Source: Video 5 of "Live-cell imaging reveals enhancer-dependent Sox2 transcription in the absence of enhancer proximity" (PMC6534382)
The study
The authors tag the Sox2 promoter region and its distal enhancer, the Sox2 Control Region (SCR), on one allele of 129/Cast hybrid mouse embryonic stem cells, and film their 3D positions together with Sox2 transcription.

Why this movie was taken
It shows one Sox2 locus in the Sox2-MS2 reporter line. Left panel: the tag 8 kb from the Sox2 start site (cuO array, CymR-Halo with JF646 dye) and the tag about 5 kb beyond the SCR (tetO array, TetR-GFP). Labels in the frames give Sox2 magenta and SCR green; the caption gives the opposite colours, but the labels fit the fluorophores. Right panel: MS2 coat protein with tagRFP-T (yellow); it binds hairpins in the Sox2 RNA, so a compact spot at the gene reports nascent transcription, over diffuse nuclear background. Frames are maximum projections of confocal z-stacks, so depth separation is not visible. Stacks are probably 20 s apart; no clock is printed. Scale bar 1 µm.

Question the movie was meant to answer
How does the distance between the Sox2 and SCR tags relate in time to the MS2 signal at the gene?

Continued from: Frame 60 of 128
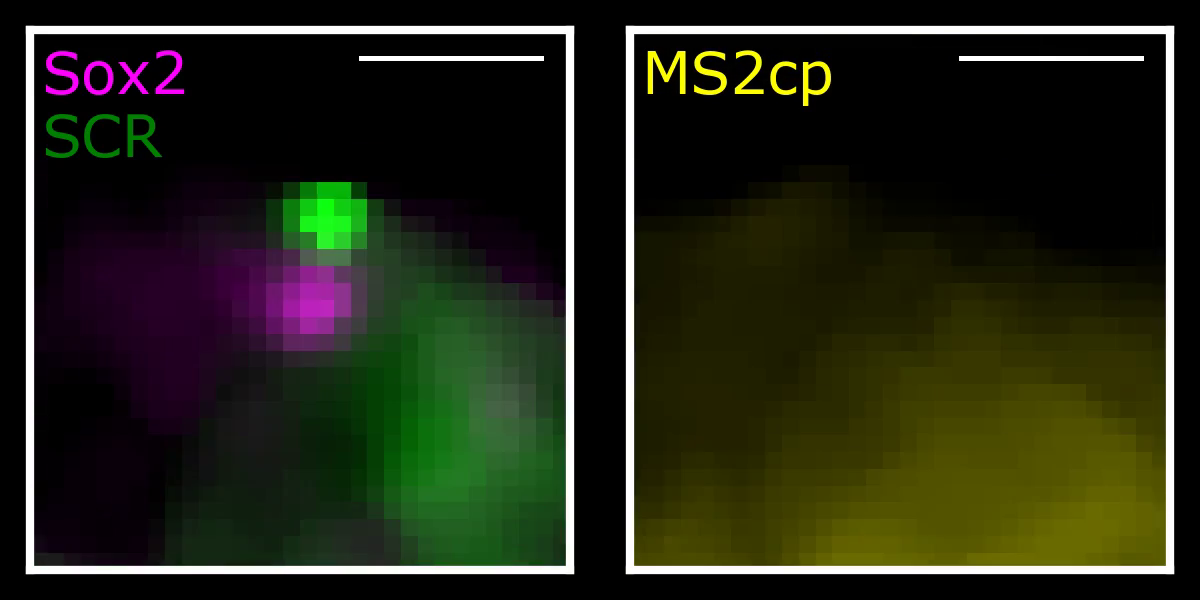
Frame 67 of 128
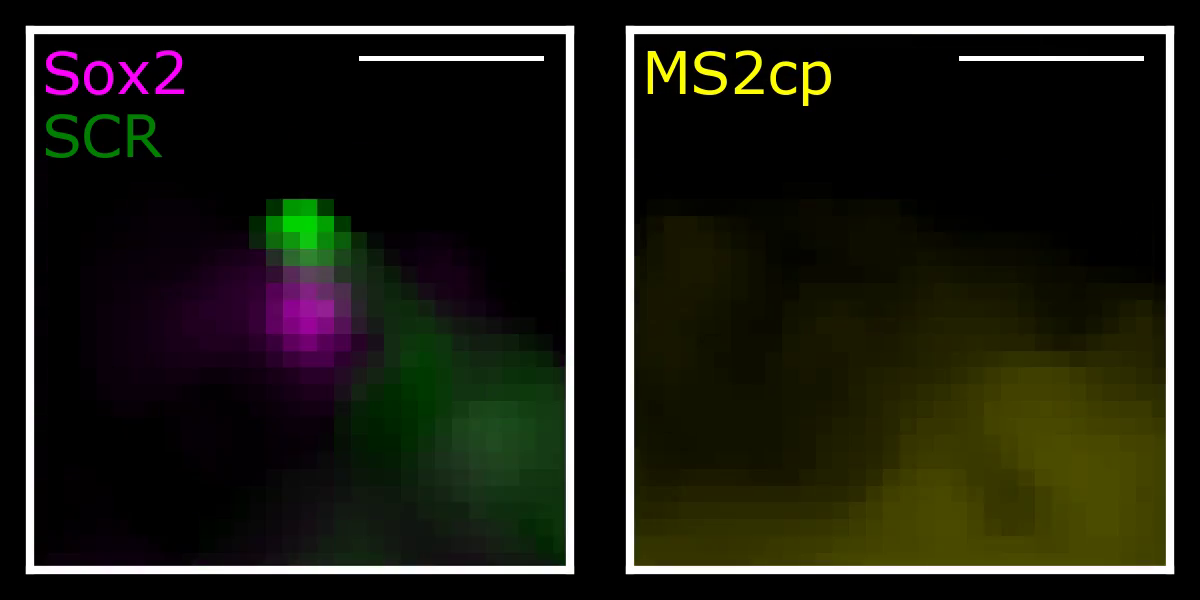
The Sox2 allele stays below detectable transcription even as its two ends make what may be their closest sampled approach so far. The SCR tag moves from about 0.48 µm to roughly 0.38 µm from the Sox2 tag, with the edges of the foci overlapping, then returns to about 0.47 µm. The dip is only about one image pixel and probably comes from a single repeated stack, so chromatin jiggling, a tilting tag axis or localization error could each explain it.

Coat protein forms no compact spot at the gene during or just after this approach. If the approach is real, proximity at this scale did not promptly trigger a visible burst. A delayed response is still possible, because polymerases must initiate and transcribe the hairpins before coat protein can gather.

Diffuse coat protein and TetR both recede, probably through nuclear movement, focus or bleaching. Both DNA tags remain visible, so the locus has not left the volume, but weak nascent RNA could be missed.

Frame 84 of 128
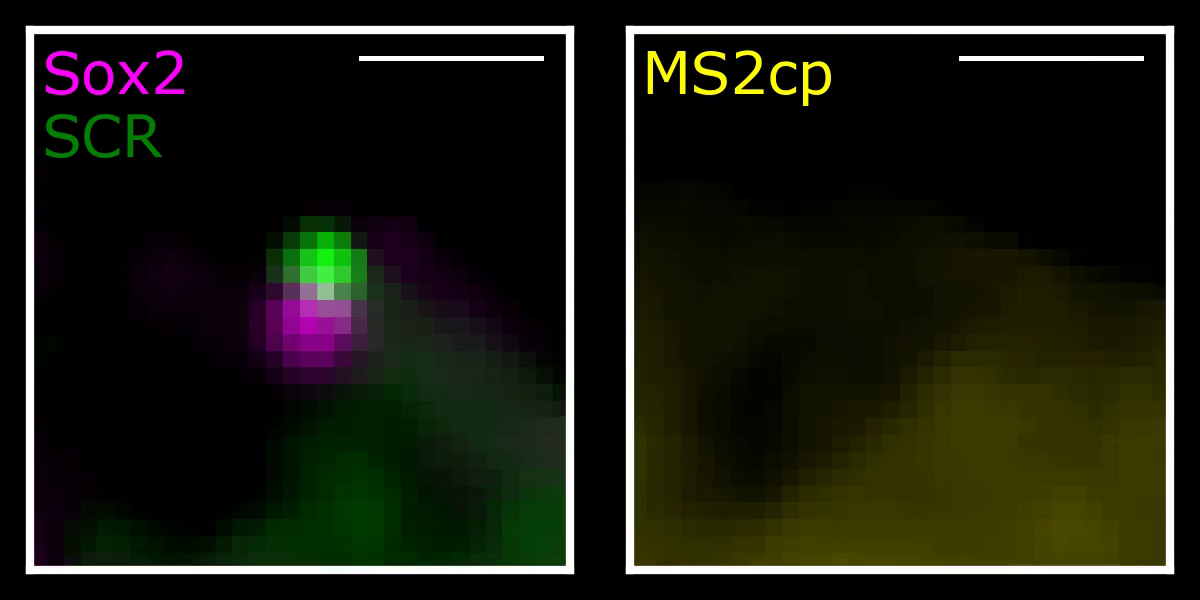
The Sox2 allele stays below detectable transcription while its two ends settle closer together. The SCR tag keeps about 0.4 to 0.47 µm from the Sox2 tag at first and stretches to just over 0.5 µm in one stack. Then, by the next stack, it lies at about 0.35 to 0.38 µm and ends at roughly 0.28 µm, the closest spacing sampled so far, with the foci overlapping. Because the approach recurs across four stacks, a single localization error is a less likely explanation than for the earlier dip. A change in chromatin folding, or the tag axis tilting into depth, could explain it.

Coat protein forms only broad, shifting patches deeper in the nucleus and no compact spot at the gene. The delayed burst I left open after the earlier dip therefore has not appeared. The Sox2 tag brightens again as the ends approach, making loss of focus a weaker excuse for the missing RNA, although the receding coat-protein haze may reduce sensitivity. The allele is now, in projection, more compact than during most of its burst, so spacing at this scale does not by itself bring prompt transcription. A response delayed by minutes remains possible.

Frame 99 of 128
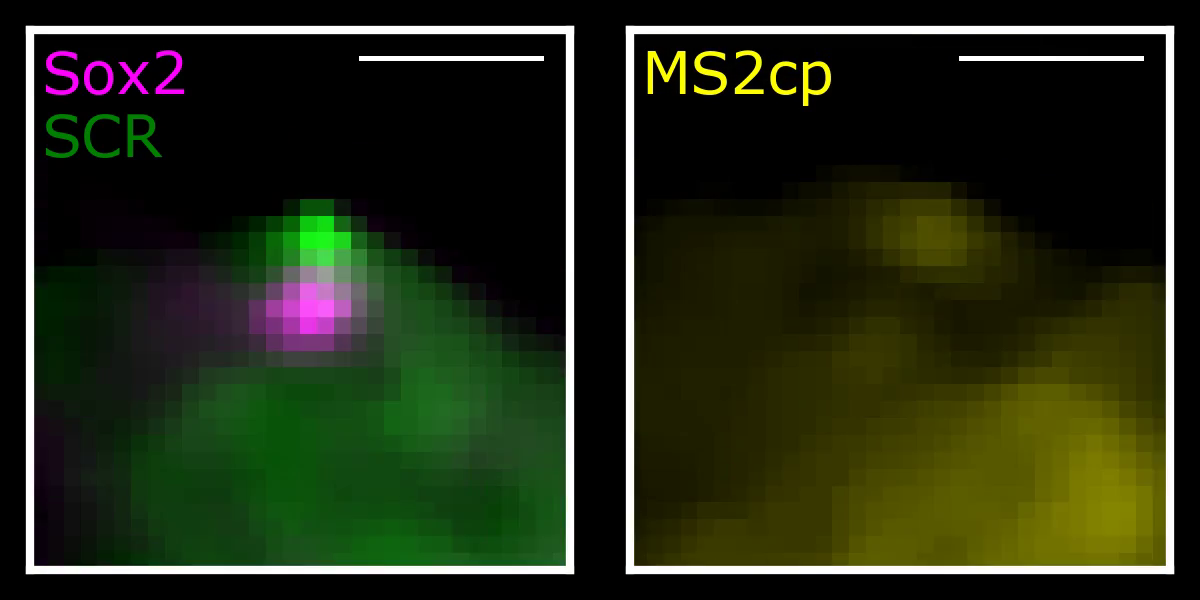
The Sox2 allele has probably begun a second burst. Coat protein makes a faint patch about 0.5 µm from the Sox2 tag, loses it in the haze, then gathers into a spot that sharpens as its distance falls from about 0.55 to 0.4 µm. That distance matches much of the first burst, and the spot moves toward the gene, unlike the earlier one that moved away and dispersed. Polymerases are probably building up hairpin-bearing RNA. The haze also rises, and a coat-protein clump about 1.2 µm away came and went, so persistence is still needed.

The SCR tag backs off from its closest spacing and stays about 0.32 to 0.4 µm from the Sox2 tag, with no further approach as the spot forms. The RNA spot nearly overlies the SCR tag, but projection and motion between exposures forbid calling this contact.

The spot appears several minutes after the allele became compact, and about three minutes after its closest approach if stacks are 30 s apart. A delayed effect of that compaction is therefore possible, as is coincidence.

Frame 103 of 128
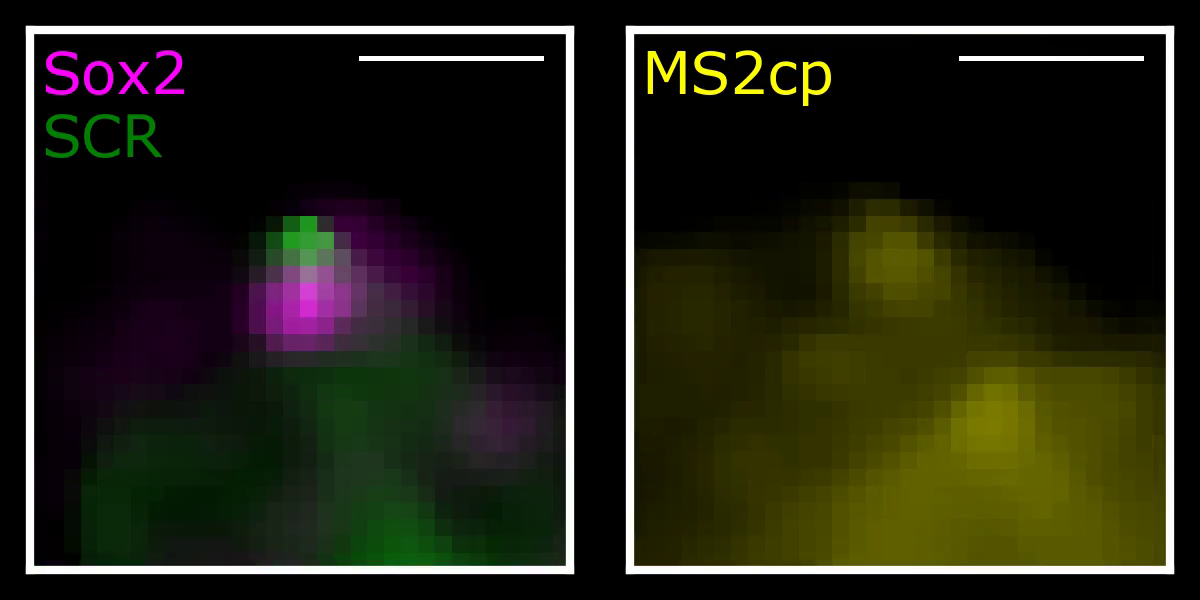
The Sox2 allele is now more convincingly in a second burst, because its coat-protein spot persists and stays with the gene. The spot moves from about 0.4 to 0.25 µm from the Sox2 tag and holds there, as nascent RNA tethered through polymerase should. The spot barely changes in strength while nearby haze rises, so the evidence is persistence and position rather than clear growth in RNA. Coat protein also forms a brighter clump about 0.75 µm away, so a chance cluster is not fully excluded.

The SCR tag draws in from about 0.36 to 0.25 µm from the Sox2 tag, as close as any sampled approach so far, then lies at about 0.32 µm. RNA signal does not rise with this brief approach, though a delayed response could follow. The burst runs in a more compact allele than the first one, which ran near 0.45 µm, so detectable transcription does not require one fixed spacing. The RNA spot lies between the tags or over the SCR tag in projection, but depth is hidden, so this does not show contact. Both DNA foci dim, probably from focus or bleaching, while the RNA spot does not.

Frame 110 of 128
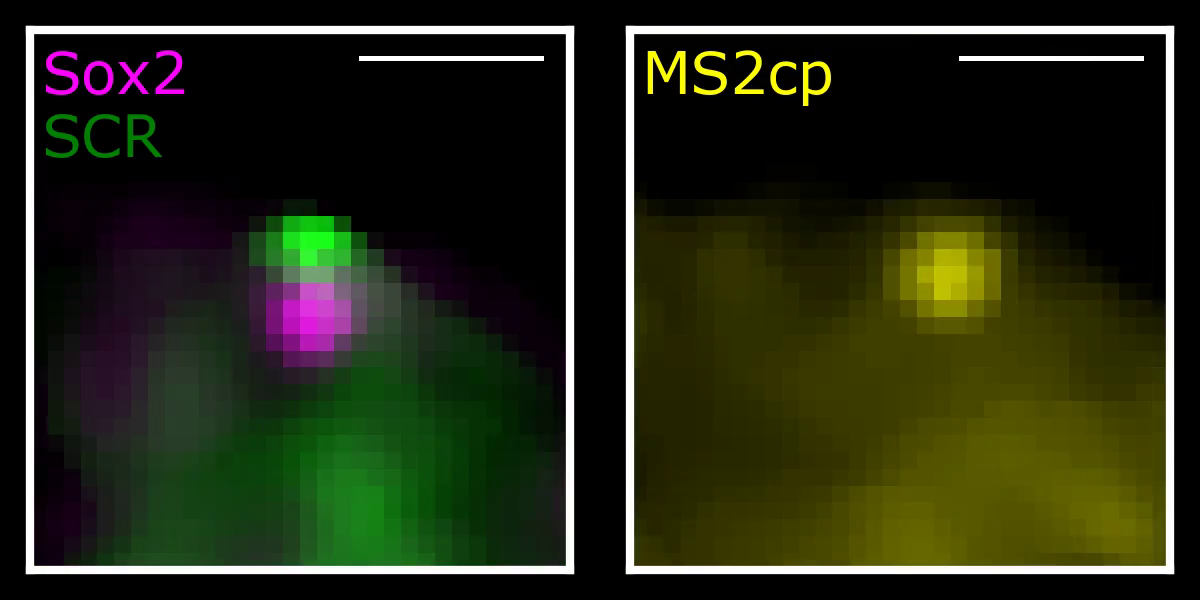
The Sox2 allele is now firmly in its second burst, with nascent RNA probably building up as more polymerases transcribe the hairpins. Coat protein at the gene first holds steady, then gathers over the next two distinct stacks into a bright, compact spot that stays about 0.2 to 0.3 µm from the Sox2 tag. The coat-protein haze around the gene barely rises, and the competing clump about 0.75 µm away disperses, so a general increase or chance cluster is now much less likely. Both DNA foci end brighter, so better focus may add to the gain. However, the RNA spot had already strengthened while the Sox2 tag was dim, so focus alone does not explain it.

The SCR tag goes from about 0.31 to just under 0.4 µm from the Sox2 tag, opening slightly as the RNA signal more than doubles. RNA signal therefore climbs without further approach, arguing against output simply following distance at that moment. An earlier contact or a delayed effect of the compact period remains possible.

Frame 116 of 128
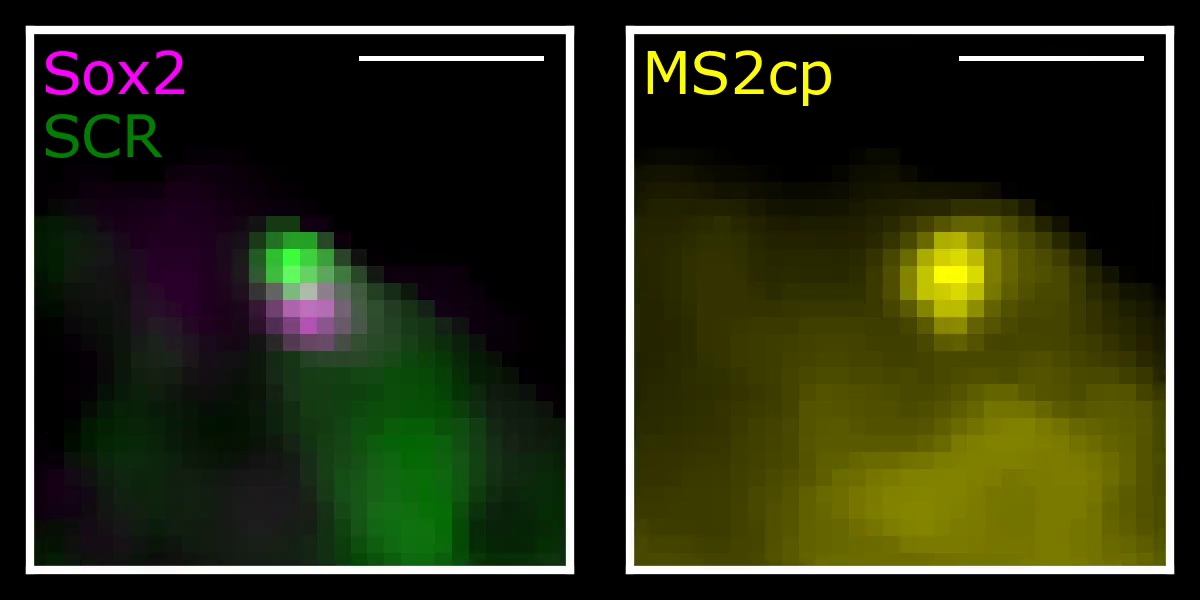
The Sox2 allele reaches its strongest RNA signal so far. Coat protein at the gene first weakens while both DNA foci are bright, then jumps into an intense compact spot in the next distinct stack and stays strong, slightly lower, in the one after. The DNA foci dim as the RNA spot brightens, so better focus is an unlikely cause; a group of polymerases has more likely transcribed the hairpins in quick succession. The late rise in haze comes after the jump and cannot explain it.

The SCR tag now draws in, from just under 0.4 to about 0.3 µm from the Sox2 tag at the RNA peak, and then to about 0.25 µm one stack later as the RNA eases slightly. That last spacing matches earlier close approaches, one made in silence and one while the RNA spot was weak. High output and compaction nearly coincide here, but the closest approach follows the peak, so it did not produce it. It could follow from transcription, or be chance chromatin motion or tilt into depth. The RNA spot's wandering, about 0.1 to 0.3 µm from the Sox2 tag, still fits tethered transcripts.

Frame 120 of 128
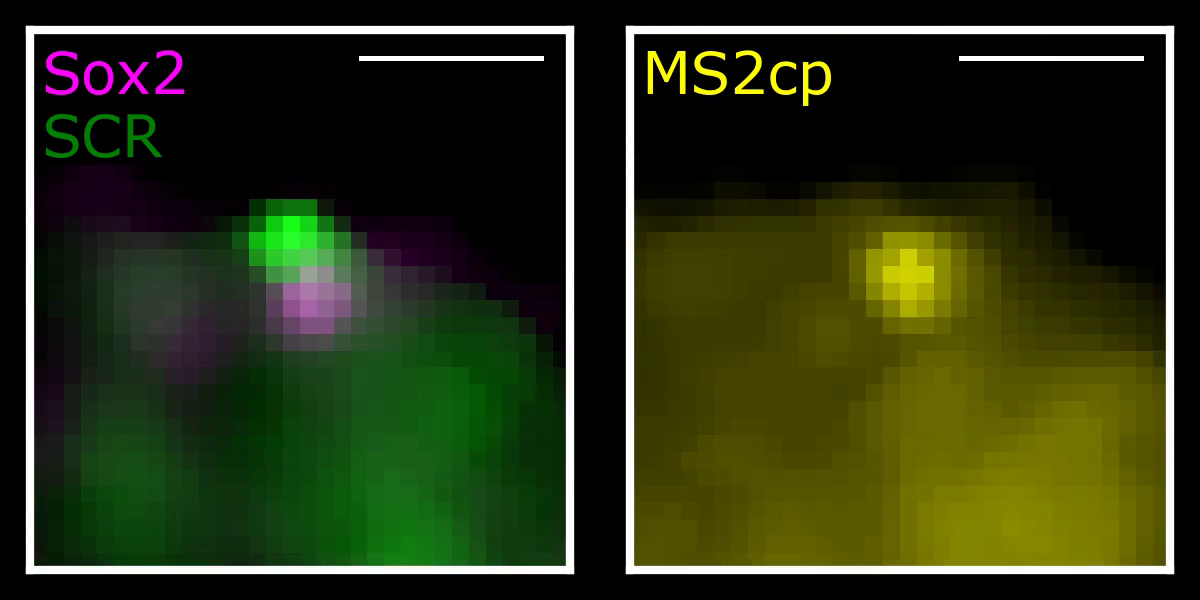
The Sox2 allele remains in its second burst, but its RNA signal slips back from the peak. The coat-protein spot dims modestly by the next distinct stack, then holds nearly steady, still compact and well above the haze. Some transcripts have probably finished and left faster than new polymerases replaced them. The SCR focus brightens as the RNA first dims, and coat-protein haze does not fall much around the gene, so defocus or exhausted supply is less likely, though a small depth shift or bleaching could contribute.

The SCR tag moves back from about 0.25 to 0.35 µm from the Sox2 tag, so the closest spacing was brief. RNA keeps easing as the tags part, but it had begun to ease while they were still closing, so parting did not start the decline, and the opening is not far beyond localization error. The RNA spot settles about 0.15 µm from the Sox2 tag, between the two tags in projection, consistent with tethered transcripts but not proof of contact.

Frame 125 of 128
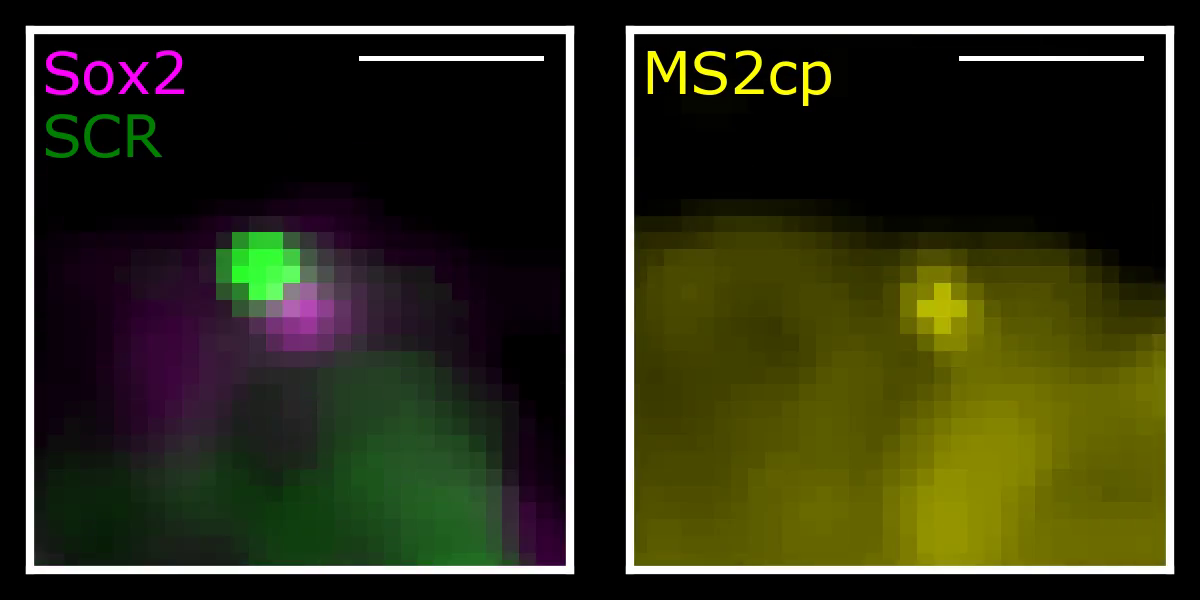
The Sox2 allele is probably winding down its second burst, though it still carries nascent RNA. The coat-protein spot shrinks and dims slightly in each of the two new stacks, leaving a small, compact spot against a rising haze. It first shrinks while the Sox2 tag brightens, so lost focus is an unlikely cause there. Finished transcripts are more likely leaving faster than new polymerases replace them, though focus or bleaching may contribute later, when the Sox2 tag dims.

The SCR tag comes within about 0.2 µm of the Sox2 tag, probably the closest sampled spacing, then returns to about 0.3 µm. The SCR focus is dim and overlaps the Sox2 tag at that point, so its position is less certain. RNA weakens slightly during the approach, so close spacing again brings no immediate rise in output, unless the response is delayed. The RNA spot ends about 0.2 µm from the Sox2 tag, on the side away from the SCR tag, so its earlier place between them was no fixed bridge.

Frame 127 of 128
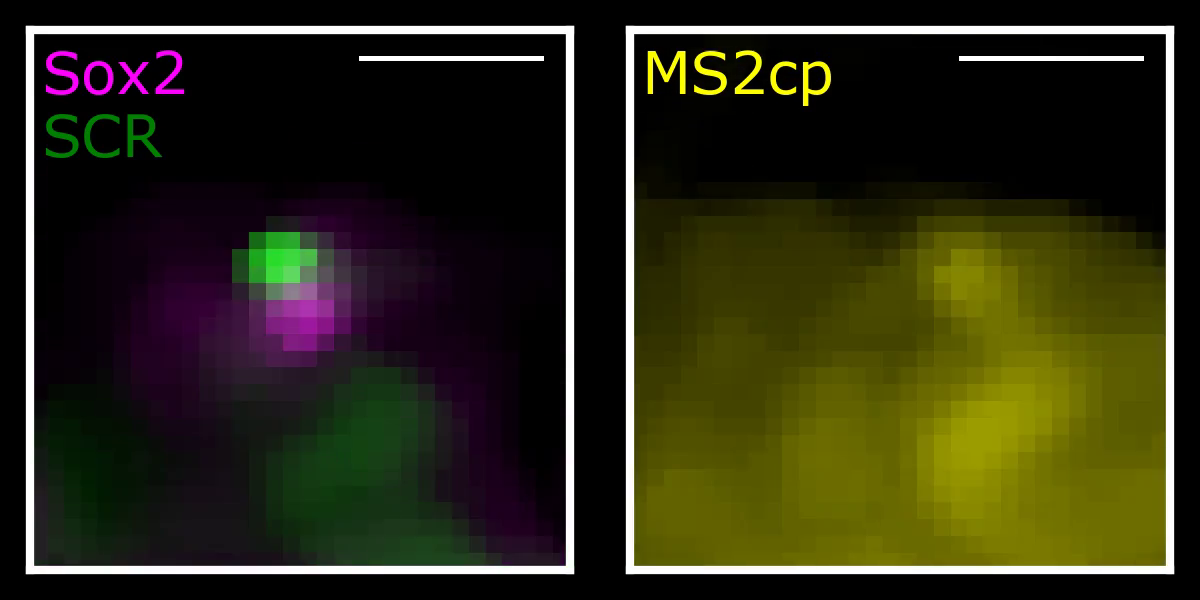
The Sox2 allele appears to be losing nascent RNA as its second burst declines. Coat protein at the gene drops to little more than half its previous strength above the haze and spreads into a broader, dimmer patch, now about 0.4 µm from the Sox2 tag. The Sox2 tag is as bright as before, and coat protein stays plentiful deeper in the nucleus, so defocus or exhausted supply is unlikely. Transcripts have more likely been released faster than new polymerases started. The patch still stands out about as much as the spot did early in this burst, so some nascent RNA probably remains, and one stack cannot show that the burst is ending.

The SCR tag stays about 0.3 µm from the Sox2 tag, so RNA is lost without the tags separating.

At this locus, one burst ran near 0.45 µm and another near 0.3 µm, and spacings close to both also accompanied silence. Sampled tag distance thus does not track transcription closely, although one allele, hidden depth and tags kilobases from the elements cannot exclude brief or earlier contacts.

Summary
Sox2 transcription in embryonic stem cells depends largely on the SCR, roughly 100 kb away. Here one allele carried DNA tags near both elements, and coat protein gathering on hairpin RNA reported transcription. The allele was barely active at frame 1, then held a clear burst from about frame 5 to 20 and faded around frame 30. It was below clear detection from about frame 35 until the 90s; a brief coat-protein spot at frames 54–58 lay 0.7–0.95 µm from the gene and vanished. A second burst appeared by frames 97–99, peaked at frame 114 and had weakened, but probably not ended, by frame 127. The tags were usually 0.4–0.6 µm apart until about frame 75, then mostly 0.25–0.4 µm from frame 78. The 128 frames hold 60 distinct stacks. At 30 s each, as clocked in the same paper's other coat-protein movies, that is about 30 minutes (20 if stacks are 20 s apart), with bursts of at least 6–7 minutes and about 14 minutes of silence between. Promoter pauses and transcript release probably explain the on-off pattern, although weak transcription could be missed.

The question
Partly answered: sampled tag distance did not track RNA signal consistently. The first burst ran near 0.45 µm (frames 7–20), and silence that followed had almost the same mean spacing, about 0.48 µm (frames 35–75). The tags were compact and silent at frames 78–84, then compact and active from frames 97–99. Within the second burst RNA and distance were essentially uncorrelated: the RNA peak at frame 114 came one stack before a close approach at 116, while approaches to 0.2–0.25 µm at frames 101 and 123 brought no immediate rise. This argues against continuous tight tag juxtaposition being needed for RNA signal, and fits genetic work in which deleting key SCR sites cut Sox2 transcription without changing promoter–enhancer contact frequency (PMC9296009). It cannot exclude brief contacts, a delay of minutes between compaction and the second burst, or contact between the elements themselves, because the tags lie kilobases away, depth is hidden, and this is one allele with two bursts.

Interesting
1. The locus seems to sit near the nuclear edge: coat-protein and TetR haze often ends just beyond the SCR tag (frames 30, 60, 103). Sox2 may burst close to the periphery. Low to moderate confidence, because the display hides weak haze and the projection may cut across depth. Labelling lamin and measuring its 3D distance during bursts would test this.

2. The tags spent long periods in different spacing ranges, averaging near 0.48 µm and then near 0.33 µm, with the change falling in the silent period. The chromatin may therefore change conformation slowly and independently of bursts; a companion movie of other cells also shows one locus with a large, lasting change in tag distance. Low confidence here: tilt could mimic this. Longer 3D tracking of many alleles, with cohesin depletion, would test it.

3. A coat-protein spot moved from 0.7 to 0.95 µm from the Sox2 tag and then vanished (frames 54–58). It could be released Sox2 RNA or a protein cluster. Low confidence. Faster simultaneous imaging of RNA and locus, plus cells lacking the hairpins, would separate these.

